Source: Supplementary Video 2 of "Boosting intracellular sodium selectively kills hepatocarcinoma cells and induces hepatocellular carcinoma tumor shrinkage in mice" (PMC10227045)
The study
The authors treat mouse and human hepatocarcinoma cell lines, primary mouse hepatocytes and tumour-bearing mice with Monensin, an antibiotic ionophore that can carry Na+ across membranes, and measure sodium, energy, water exchange and survival.

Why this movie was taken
It is the Monensin-treated condition in normal-sodium medium, one of a set with untreated and sodium-free counterparts. Mouse hepatoma cells (Hepa1c1c7, "C1C7") are in DMEM with Na+ and 10 µM Monensin. Green is ION NaTRIUM Green-AM, a dye loaded into cells beforehand that is brighter when intracellular Na+ rises. Violet is TO-PRO-3, which cannot enter intact cells and stains the nuclei of dead ones. Both are overlaid on grey brightfield in a single panel. Widefield live imaging, 20x objective, 37 °C, 5% CO2. The methods state an image every 30 min over 20 h; this file has only 7 frames, no clock is visible in the frames supplied, and its exact time span is not given. Scale bar 50 µm.

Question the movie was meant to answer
Do intracellular sodium signal and cell viability change over time in cells exposed to Monensin, and if so, when and in which cells?

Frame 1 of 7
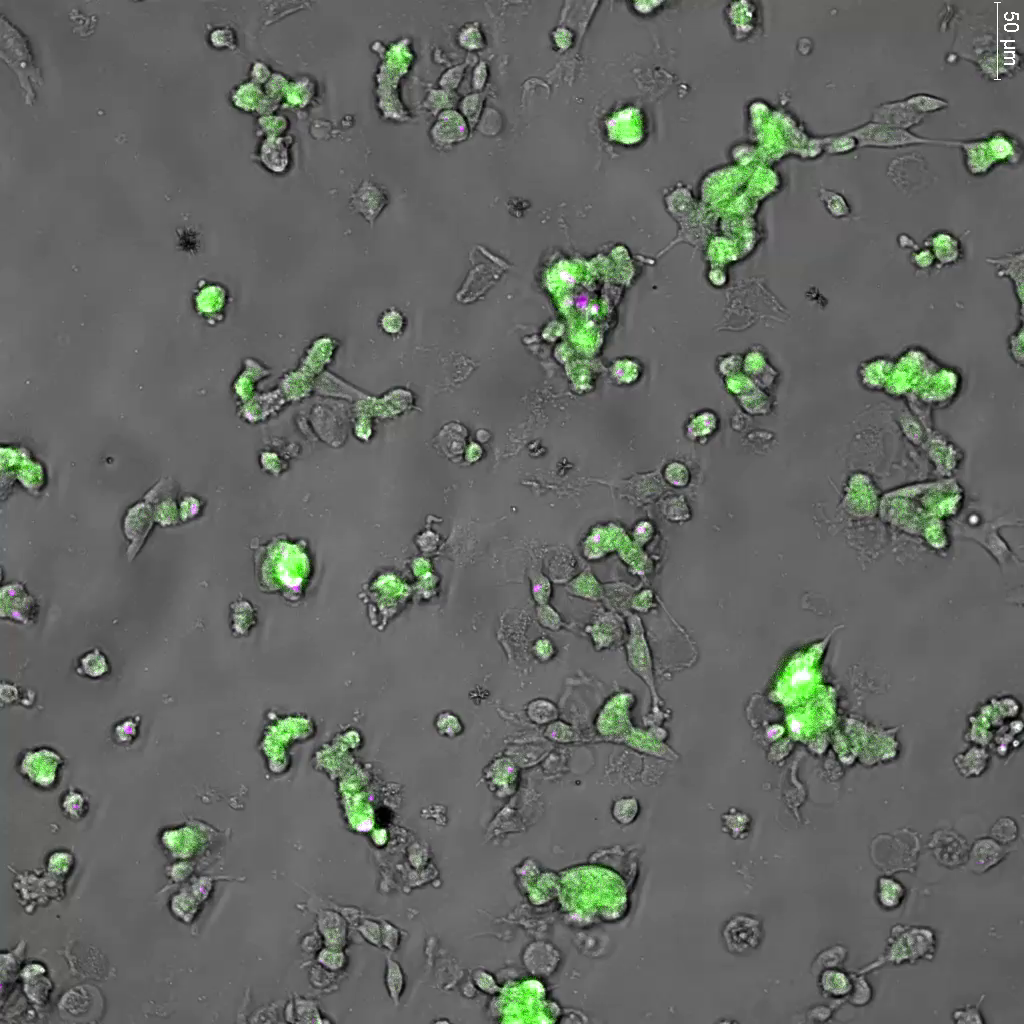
These mouse hepatoma cells normally hold cytosolic Na+ far below the medium's level: the Na+/K+-ATPase spends ATP to export Na+, and the resulting inward gradient powers nutrient uptake, pH control and volume regulation. Monensin is known to exchange Na+ for H+ one for one across membranes (PMC6361972), so in Na+-containing medium it should let Na+ run down that gradient into the cell, loading the pump, raising ATP demand and drawing in water. The experiment asks whether Na+ rises, and whether cells then lose membrane integrity and admit TO-PRO-3.

At this point most cells still exclude TO-PRO-3. It appears mainly as small spots on scattered cells, probably fragments or condensed chromatin, with one larger patch inside a central cluster that may be a dead nucleus. ION NaTRIUM Green is very uneven: rounded, piled-up cells are bright, while flat, spread cells with thin processes are dim. Widefield light sums through depth, so thickness exaggerates that contrast, but it is probably not the whole signal: similarly rounded cells in the sodium-free movies are almost dark. In the untreated counterpart's first frame rounded cells are bright too, yet signal covers about 7% of the cell area against roughly a fifth here. That fits Na+ already loaded by Monensin, though piling, dye loading or display scaling could differ between single fields. Some cells are already blebbed or granular, and faint, flattened remnants lie between them, so the culture is not uniformly healthy.

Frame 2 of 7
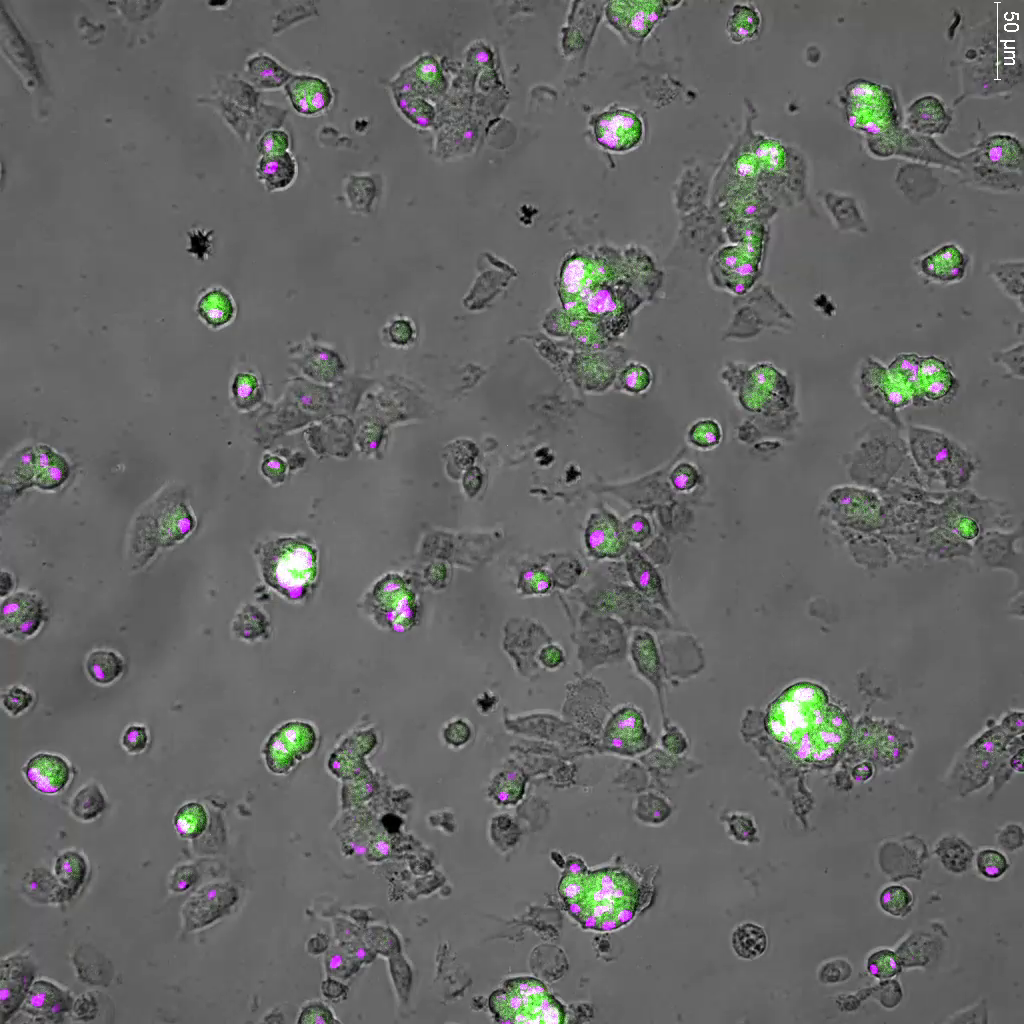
Cells across the culture are taking up TO-PRO-3: many that excluded it now carry compact patches about 6 µm across, in rounded cells, in clusters and in a few flat cells. Some patches are probably condensed nuclei, but many are off-centre and their cells still hold ION NaTRIUM Green, which a fully ruptured cell should lose quickly. Uptake into endosomes or a partial leak therefore fits better than general membrane rupture; engulfed debris is less likely where the cell is isolated. The untreated movie shows only a few small spots at this frame and the sodium-free Monensin movie only small, sparse ones, so the widespread uptake appears to need both Monensin and Na+, with one field per condition.

Sodium signal falls rather than rises, with bright area dropping by about 40%. The densest aggregates remain bright, whereas the long upper-right cluster and several smaller groups have dimmed as their cells flattened, losing their sharp, piled-up outlines. Thinning, dye leakage or restored Na+ export could each explain this, and an early Na+ peak could have fallen before or between frames. Other aggregates rounded into smooth, compact masses, perhaps through contraction or osmotic swelling; similar smoothing in sodium-free Monensin medium means Na+ entry need not be the cause.

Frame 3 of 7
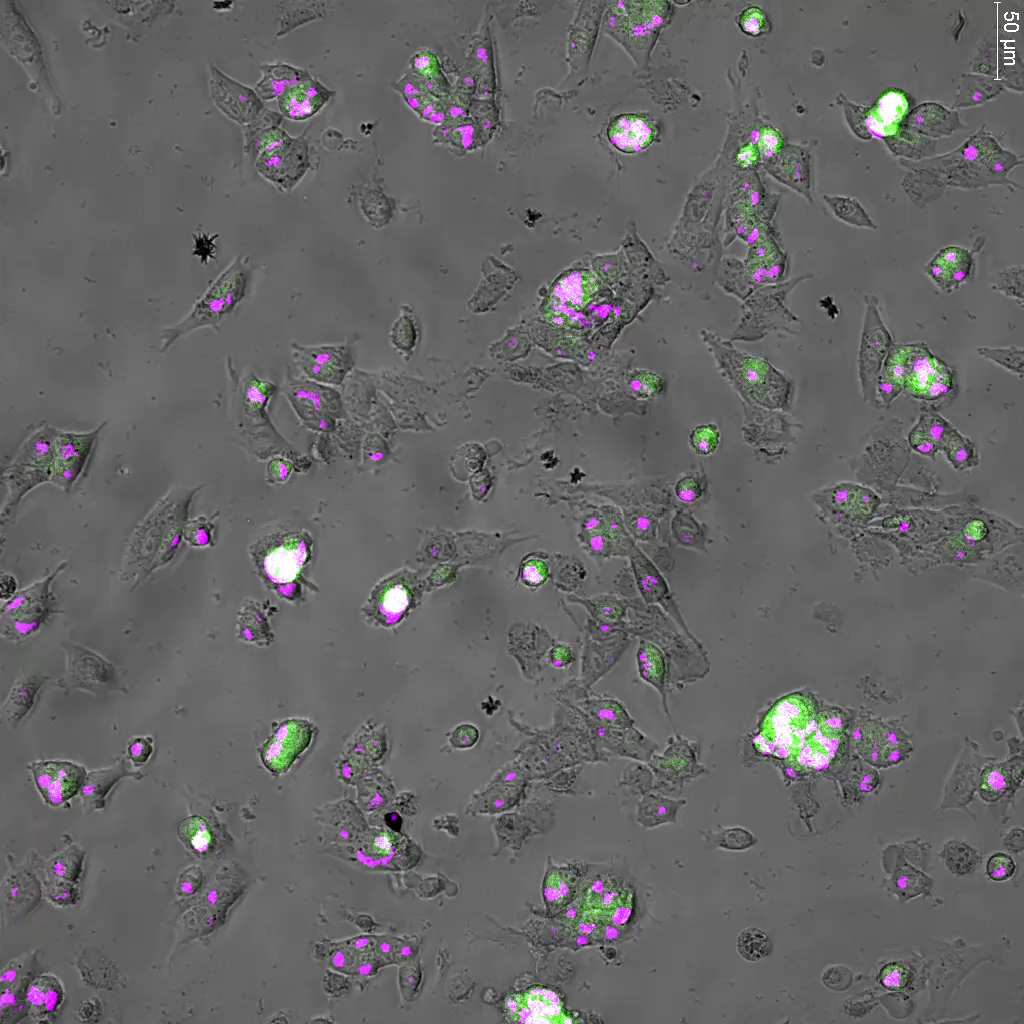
Many of these cells are re-spreading, which live cells do with actin-driven protrusion, adhesion and ATP. Rounded cells and clump edges have flattened into polygons and spindles: the isolated round cell at left is probably the one now drawn out with processes, and a rounded cell right of centre has grown a tapered end. Untreated and sodium-free cells are also spreading, so this is probably settling after plating or dye loading rather than a response to Monensin.

TO-PRO-3 keeps entering, its patches covering about 60% more area than a frame ago. Several spreading cells carry multiple off-centre patches, some beside an oval nucleus that stays unstained. That favours dye held in endosomes or lysosomes, or engulfed dead-cell debris, over nuclear staining, so uptake here does not by itself mean death.

ION NaTRIUM Green dims in most spreading cells, through thinning, dye loss or restored Na+ export; it also falls in untreated cells, so the fall is not specific to Monensin. A minority diverges: the rounded body at upper right and two compact groups left of centre are now intensely bright in both signals, fitting local Na+ overload with failing membranes, though compaction and signal overlap could contribute. Cells have not responded uniformly, and sustained Na+ rise is not evident in most.

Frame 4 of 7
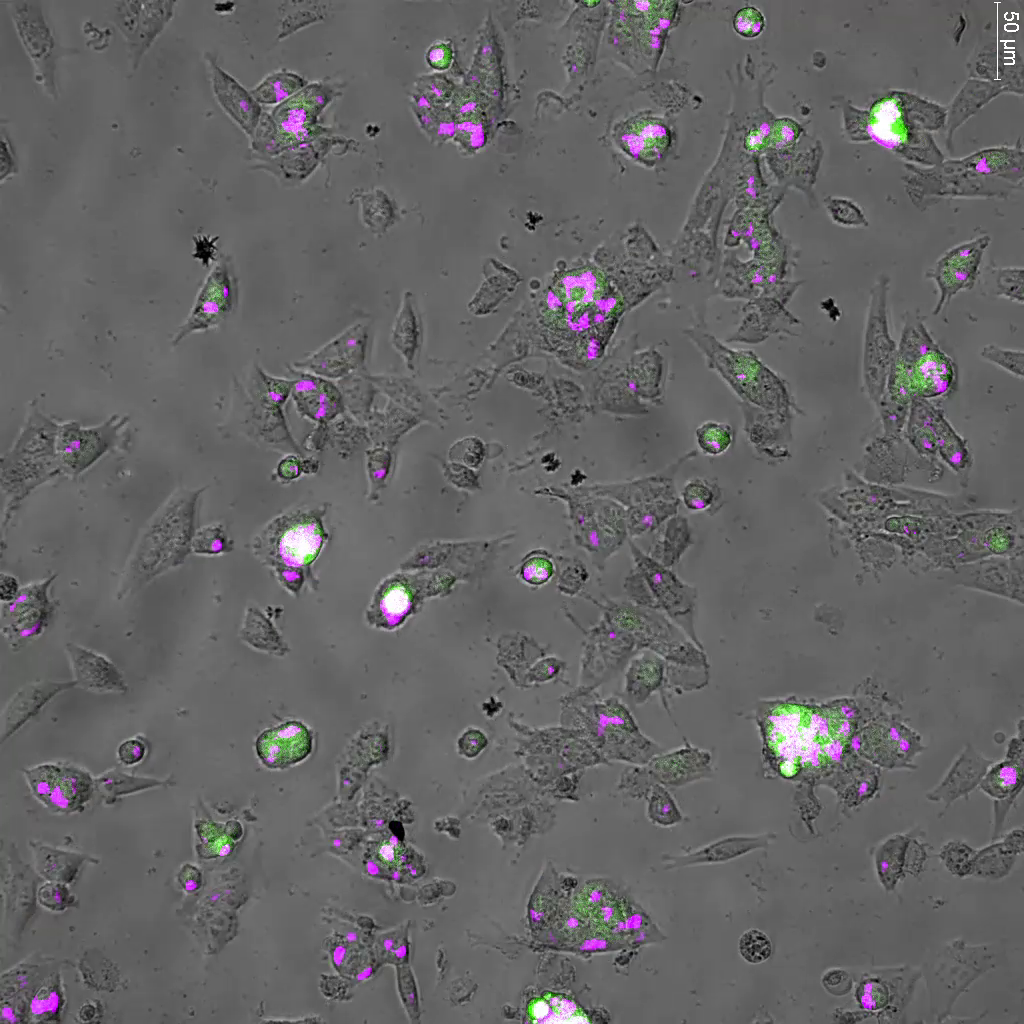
Most cells are still recovering a spread, adherent shape rather than dying, so their actin, adhesions and ATP supply must still work. The rounded cell near the right edge has become a spindle with processes while carrying TO-PRO-3 patches, the large lower cluster has flattened into a polygon, and an unstained cell near it has elongated.

TO-PRO-3 is also receding in places: the small cell below the left bright group spreads and loses its patch, and the pair at far left keeps less. A dead nucleus should hold the dye, so this strengthens the endosome or debris reading; dispersal or loss of focus could contribute. The central cluster does the opposite, gaining broad patches.

ION NaTRIUM Green falls further in that central cluster and in flattening cells, which still cannot separate Na+ export from thinning or dye loss. The compact double-bright bodies do not behave alike: the upper-right body and the one left of centre hold their brightness, while the larger left group loses about a third of its sodium signal. They may mix damaged cells with living cells that are still piled up. One bright cell at lower left has turned irregular and blebbed and holds less TO-PRO-3, so it may be injured but is not clearly dead.

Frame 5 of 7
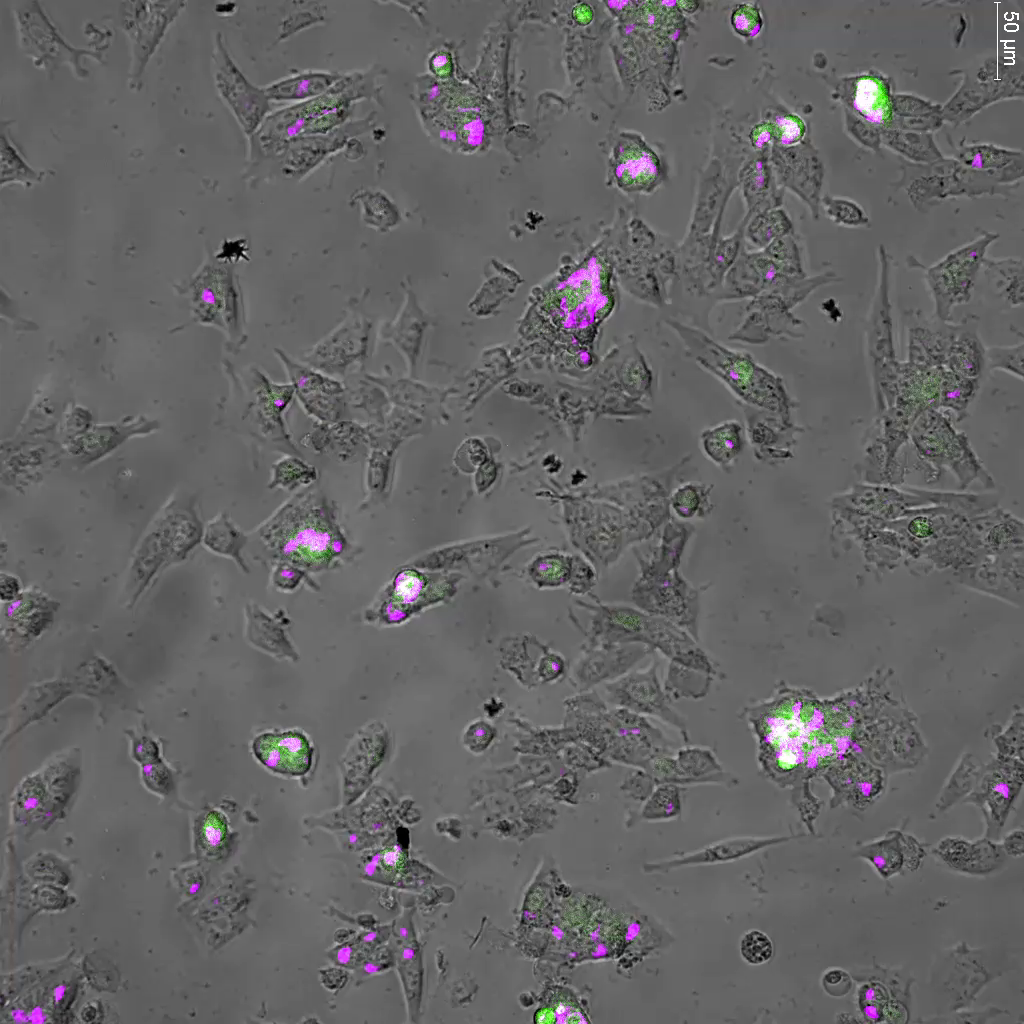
Most cells keep re-spreading and losing both signals, so they still have the ATP and intact cortex needed for adhesion. The doubly bright rounded cell on the right-hand cluster has flattened into its neighbours, leaving only diffuse ION NaTRIUM Green and small TO-PRO-3 spots. The spindle above it broadens and nearly clears its patches, and the small cell beside the left bright group spreads, free of dye.

That left group also dims sharply and extends, and the compact body left of centre loses about half its sodium signal, so double brightness does not mark a cell as irreversibly dead; some of these were probably piled-up living cells. Lower Na+, thinning, dye export and clearance of engulfed material all remain possible.

A few cells go the other way. The rounded pair atop the long cluster brightens, mainly in TO-PRO-3, and the blebbed cell at lower left has compacted around a bright TO-PRO-3 patch while its sodium signal falls, possibly from injury. The central aggregate contracts and its patches merge. Any loss of viability is local and asynchronous, without a culture-wide Na+ rise.

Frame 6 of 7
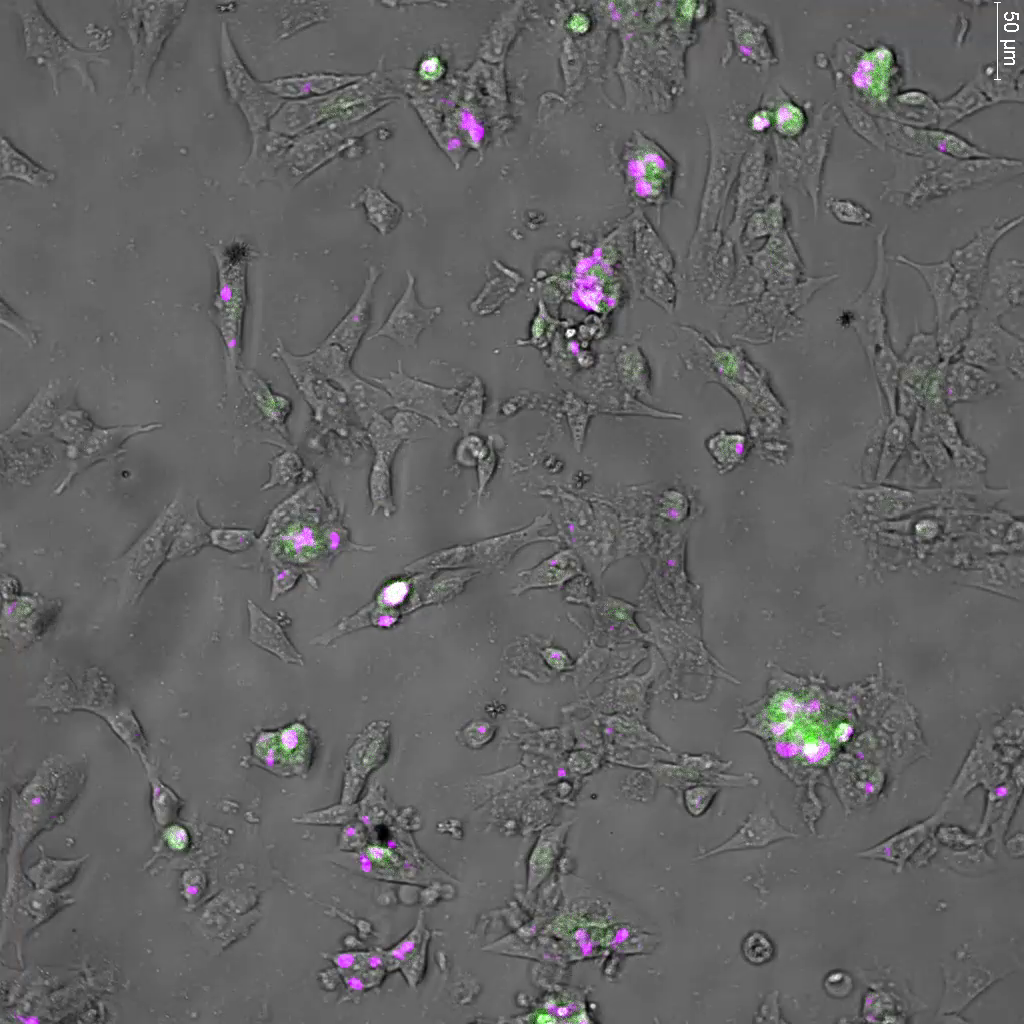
Dye-marked cells become a smaller minority while most of the culture keeps its adhesion and motility, so its energy supply still supports actin remodelling. The rounded cell at the top, left of the bright upper-right body, flattens into a polygon with little ION NaTRIUM Green; the cell with two TO-PRO-3 spots at left narrows into a spindle, and the lower spindle broadens. The upper-right body itself loses about half of both signals after staying bright since frame 3, and the injured-looking cell at lower left keeps little TO-PRO-3, both hard to square with fixed, dead nuclei.

The central aggregate instead loosens into blebs and small round bodies along its lower edge, beside a small cell bearing processes. Dying cells fragmenting or being shed could produce this, as could living cells spreading away from debris; its TO-PRO-3 patches look lumpier, partly through a change of focus.

In the pair left of centre, one compact body brightens again in sodium signal after dimming last frame, while its neighbours elongate. It has been doubly bright since frame 3, so this is a fluctuation rather than a new Na+ overload; shape or focus may cause it, and signal overlap limits any Na+ reading. Flat cells stay dim, giving no evidence of delayed, culture-wide Na+ overload.

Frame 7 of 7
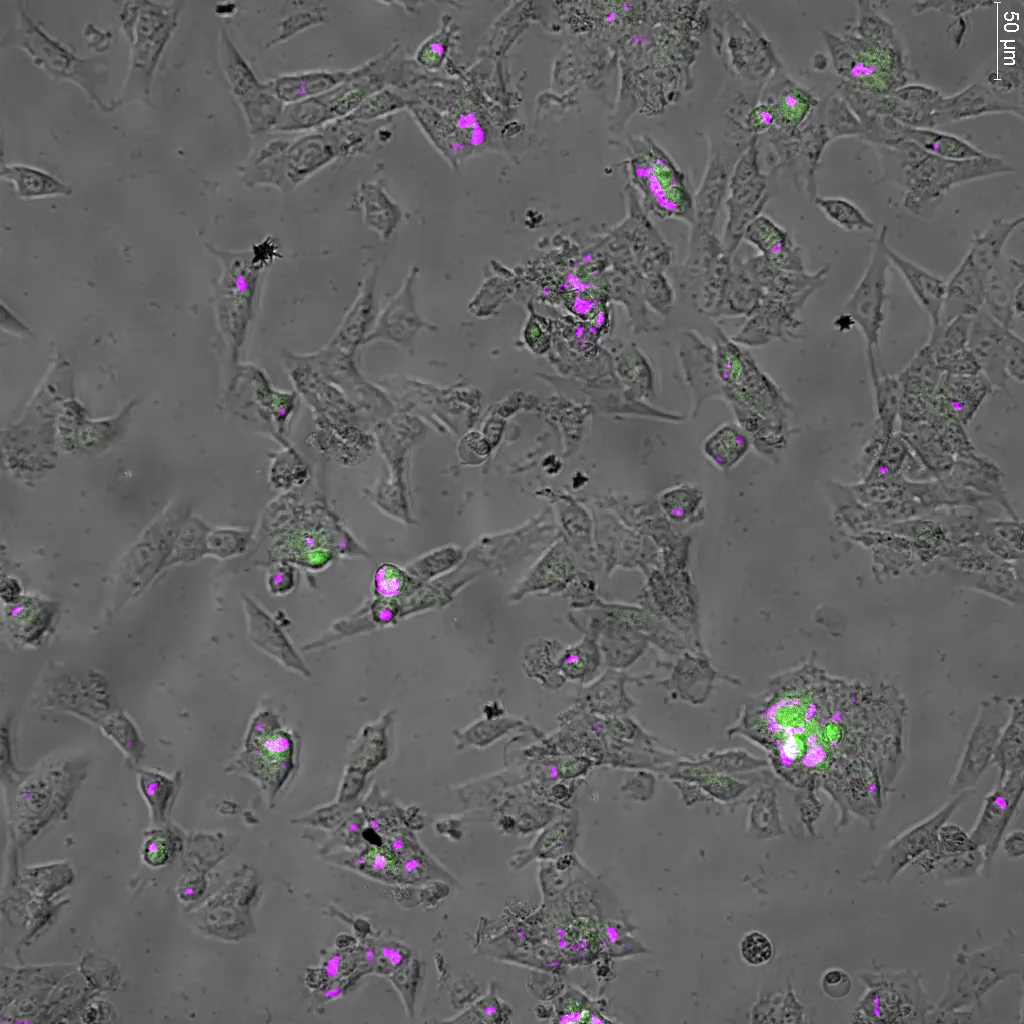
Most cells end the movie adherent, spread and without TO-PRO-3 in their nuclei, so Monensin has not caused culture-wide membrane failure in this field. The bright upper-right body flattens and dims further, the compact group at lower left draws out into a spindle, and the central aggregate opens into a granular sheet with its TO-PRO-3 split into scattered patches. Live cells spreading out and dispersing engulfed debris would explain this, although some round bodies remain at its lower edge and a focus shift also alters texture.

Damage remains local. The large right-hand aggregate keeps both signals in distinct round bodies, and the intensely bright cell left of centre stays rounded but less saturated. Below the left cluster, a small cell rounds up around its TO-PRO-3, probably injured.

Flat cells remain dim in ION NaTRIUM Green. Untreated cells dim and spread similarly, so neither change can be credited to Monensin. What sets this culture apart is the TO-PRO-3 that persists in scattered cells, absent from the untreated field by now, and a sodium signal still about threefold higher per cell area, which fits residual Na+ loading if dye loading and display match. Pump compensation could limit the loading, dye loss or thinning could hide a rise, and an early, brief peak remains possible.

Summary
Hepatoma cells keep cytosolic Na+ low with the Na+/K+-ATPase. Monensin is known to exchange Na+ for H+ across membranes (PMC6361972), so it should load cells with Na+, raise pump ATP use and draw in water. The time span is not given, so I use frame numbers.

In frame 1, rounded, piled-up cells are bright in ION NaTRIUM Green and most cells exclude TO-PRO-3. TO-PRO-3 patches become widespread in frame 2 and peak in frame 3, often off-centre in cells that look alive. From frame 2 onward, clumps flatten and most cells spread, extend processes and elongate, so adhesion, actin and ATP supply still work. Sodium signal falls throughout, with the largest drop between frames 1 and 2, and TO-PRO-3 recedes from many cells between frames 4 and 7. A minority stays rounded and bright in both signals, notably in the large right-hand aggregate and one cell left of centre. By frame 7, the culture is mostly spread and adherent, with local damage.

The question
Partly answered. Both signals change, but not as a simple Na+ rise followed by death. ION NaTRIUM Green covers 7.7% of the field in frame 1 and 1.2% in frame 7. Untreated cells show a similar several-fold fall and the same spreading, so neither is a Monensin effect. Per cell area, sodium signal is about three times the untreated level from frame 1 to frame 7, and both sodium-free movies are almost dark. This fits Na+ loading before or by frame 1, but one field per condition and unknown display scaling leave it unproven. TO-PRO-3 is the clearest difference: patches rise from about 0.1% to 2.2% of the field by frame 3, then fall to 1.0%, against less than 0.1% and then none in untreated cells. They clear from living cells, so they cannot simply count deaths. Most cells look viable in frame 7. In Video 5, the same treatment in another field, spread cells round up, fill with vacuoles, brighten and later show TO-PRO-3, so this movie does not exclude Na+-linked toxicity.

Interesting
1. Reversible TO-PRO-3 patches (frames 2–7). They are abundant only with both Monensin and Na+, and smaller and brief with Monensin alone. Living cells may trap the dye in endosomes: by exchanging Na+ for H+, Monensin can raise the pH of acidic compartments and swell Golgi cisternae (PMC6361972). Engulfed debris or a transient leak is possible. Moderately sure it is not nuclear in many cells. Test: confocal imaging with a nuclear dye and LAMP1 or dextran, with and without Monensin and Na+.

2. Re-spreading during exposure (frames 2–7). Cell-covered area grows by roughly 35–45% here and in the untreated and both sodium-free movies, so cells are probably still settling after plating or dye loading, and Monensin does not block it. Sure of the spreading, fairly sure it is shared. Test: add Monensin to fully spread cells, with and without ouabain, and measure ATP and ratiometric Na+.

3. Persistent bright bodies within spread cells (right-hand aggregate, frames 3–7). Clustered cells may be more vulnerable, or spread neighbours may be holding or engulfing dying cells. Similar bright bodies dim and flatten by frame 7, so brightness alone does not mark death. Low confidence, because thickness also brightens signal. Test: three-dimensional imaging with caspase and membrane reporters, mixed differently labelled cells, and controlled plating density.

